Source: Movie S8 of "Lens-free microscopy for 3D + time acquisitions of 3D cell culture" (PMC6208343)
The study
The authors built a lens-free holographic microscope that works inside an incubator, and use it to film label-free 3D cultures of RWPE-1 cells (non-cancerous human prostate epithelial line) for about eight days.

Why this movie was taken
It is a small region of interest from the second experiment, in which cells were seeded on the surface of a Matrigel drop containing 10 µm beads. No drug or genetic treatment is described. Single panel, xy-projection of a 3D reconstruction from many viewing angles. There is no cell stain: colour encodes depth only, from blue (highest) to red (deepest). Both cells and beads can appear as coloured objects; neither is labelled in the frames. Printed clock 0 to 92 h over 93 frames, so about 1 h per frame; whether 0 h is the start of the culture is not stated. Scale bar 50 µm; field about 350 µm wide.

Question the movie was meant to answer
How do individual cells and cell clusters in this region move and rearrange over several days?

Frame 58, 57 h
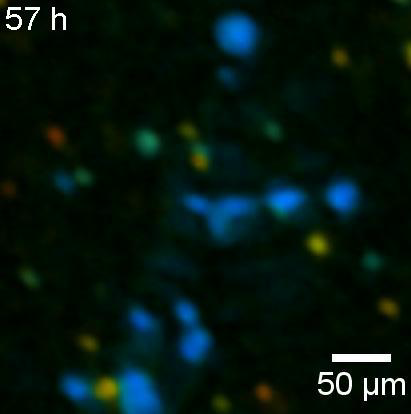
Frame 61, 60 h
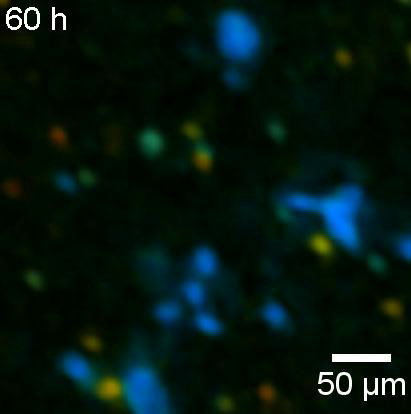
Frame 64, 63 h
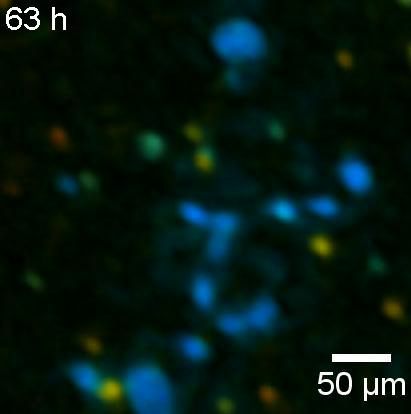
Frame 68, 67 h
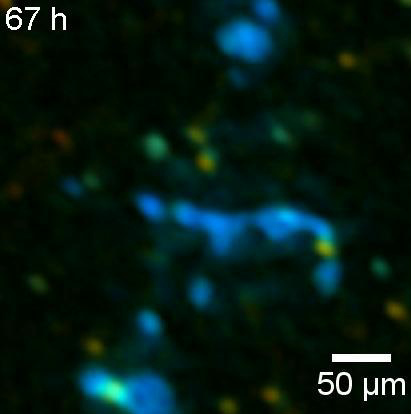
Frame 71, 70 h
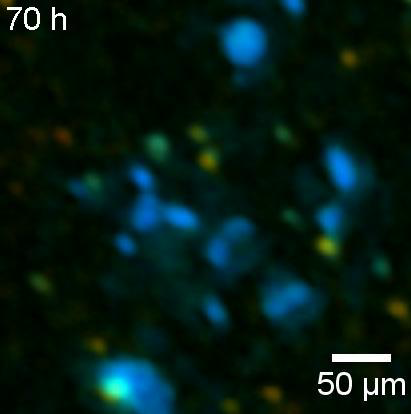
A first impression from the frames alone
A T-shaped node of cells re-forms at nearly the same place after the site has been emptied. Seen: at 57 h a downward-pointing three-armed group sits on a horizontal file. By 60 h the site is vacant and its cells are elsewhere. At 63, 65, 67 and 68 h a very similar three-armed node and horizontal row occupy about the same place relative to nearby likely beads (within roughly 10 µm by eye). Freely exchanging crawlers should not rebuild the same branch point. Inference: the gel surface may hold a local memory there, such as a groove, a patch of deposited laminin or fibronectin, or softened matrix, and cells settle into it. The notes describe route reuse only from 70 h, so this would be an earlier and more specific case. The same cells returning by chance, or a non-moving structure hidden beneath, could also explain it.

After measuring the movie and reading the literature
Crawling cells rebuild a vacated three-way junction
In one filmed episode, crawling prostate cells left a three-way meeting point empty for about three hours and then rebuilt it about 10 µm away, most likely by turning back along routes that cells in this culture already tend to reuse.

No test here identifies a cause: no matrix was imaged, and cells that touch and are filmed hourly could not be followed individually. What follows is one episode at one site, plus counts of path reuse in one culture.

Normal prostate epithelial cells crawl in trains on a Matrigel drop. The first reader saw a T-shaped meeting point dissolve and return, and that is correct. After registration to beads, a three-armed node stands near one point at 56-57 h, the site is empty in all three frames from 58 to 60 h, and a node with similar arm angles stands at 65-68 h about 9 µm away. Brightness at 59-60 h is background, so no detectable cell stayed; repeated frames and drift do not explain it.

The emptying was partial. Only the node and left arm cleared; cells stayed on the right arm and on the stem throughout. The row bunched about 100 µm to the right, then came back. Whether the same cells returned is untested.

Lanes are reused narrowly. At 54-70 h a spot vacated for three hours or more is refilled at 0.24, against 0.10 for vacant spots 10 µm away. By blocks the exact site wins in 10 of 16 and loses in 4; at 69-92 h it wins in 14 of 19 and loses in 3; at 36-54 h it ties, 5 against 5 of 14. The same bias is present in S6 outside this region and in S7, both from the same culture.

The junction shows no demonstrated memory beyond that. Within 5-12 h it is the only junction episode to recur, but random occupied pixels do nearly as well (p=0.12-0.18, low power). With no time limit, 3 of 7 or 8 emptied junction sites get a junction again, including this one. The row slides about 25 µm relative to beads, more than shallow beads do. The site is almost unused after 71 h, and the later branch passes to its right. A permanent groove or patch at this point is unlikely. Reversing trains, a short-lived cue or tension remain possible.

The source paper describes turning back, trains, an exact path used both ways and paths becoming branches. Fig. 5d pictures this region at 55, 60, 65 and 70 h without remark; Figs 4 and 6 do not show the node. Epithelial cells retracing their own footprints are established on patterned and coated surfaces (PMC8257581). What remains new is one measured vacancy and return, an instance of known path reuse.

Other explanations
1. Lasting local memory of this branch point (groove, deposited laminin/fibronectin, softened gel): about 12%. Seen for it: position and angles recur within about 10 µm. Against: no significant excess over occupied pixels (low power), 3 of 7-8 emptied junction sites recur anyway, the row slides about 25 µm, disuse after 71 h.
2. Coherent trains reversing on their own path with no substrate cue: about 45%, compatible with the best explanation. For: the authors describe cells turning back and cohesive trains; cells stayed on the right arm and stem throughout. Not separable from a surface cue here.
3. Chance: about 15%. Layout p=0.004, but the region was chosen after viewing, frames are dependent, and junctions are common.
4. Tension or attraction between clusters fixing the lanes: about 25%, may coexist with 2, untested. For: the stem points to the lower-left cluster and the row slides smoothly. Against: the row does not join the two fixed clusters.
5. Stationary unresolved cell, drift or repeated frames: under 3%. A thin process below detection is not excluded.

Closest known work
Nearest: PMC8257581 (opened). MDCK and Caco2 cells, and some RPE1, leave long-lived footprints (fibronectin and laminin measured for MDCK) and turn back into visited ground. Same: epithelial cells returning along a visited path. Differs: isolated cells on micropatterned lines or coated 2D surfaces, with replating as the test; no trains, Matrigel or junction.
PMC6208343 (source, opened): same movie; reports path reuse, turning back and paths becoming branches. Left as new: one measured vacancy and return of a junction, and the revisit rates.
PMC12716403 (opened): MDA-MB-231 microchannel networks with junctions in collagen, citing earlier track reuse. Differs: cancer cells, fibrillar collagen, no vacated and rebuilt node in passages read.
PMC10198726 (abstract only): neural crest leaders remodel fibronectin into a scaffold for followers.
PMC9424768 (abstract only): airway smooth muscle networks on Matrigel with collagen.

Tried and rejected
Hidden stationary cell: rejected, blue 10-11 of 255 at f60-61. Drift or duplicated frames: rejected.
Node-specific memory: not significant, and other junction sites recur. My first draft called this the only junction that re-formed; that holds only for the 5-12 h window and is corrected here.
Route memory from f63-70 to f74-93: correlation 0.16, p=0.10, not significant. f48-54 versus f63-70: 0.28, p=0.048, borderline. The intervening f59-61 maps also correlate with those before and after (0.34, 0.35), so part of the p=0.004 layout match is a row that never fully left.
Revisit bias in S8 f37-55: tie by block. First S6 test (20 of 23 tiles positive in each period) could be inflated by flickering static objects; repeated with strict dark thresholds and static objects masked, without drift correction, and the bias stayed.
S7 f60-95 rates under 0.6%: direction the same, too sparse to use. One script failed on a software argument.
Nulls shift or flip masks, or displace sites; none models crawling cells. Not run: a random-walk-with-reversal simulation, individual tracking, and matrix imaging, which these data cannot supply.

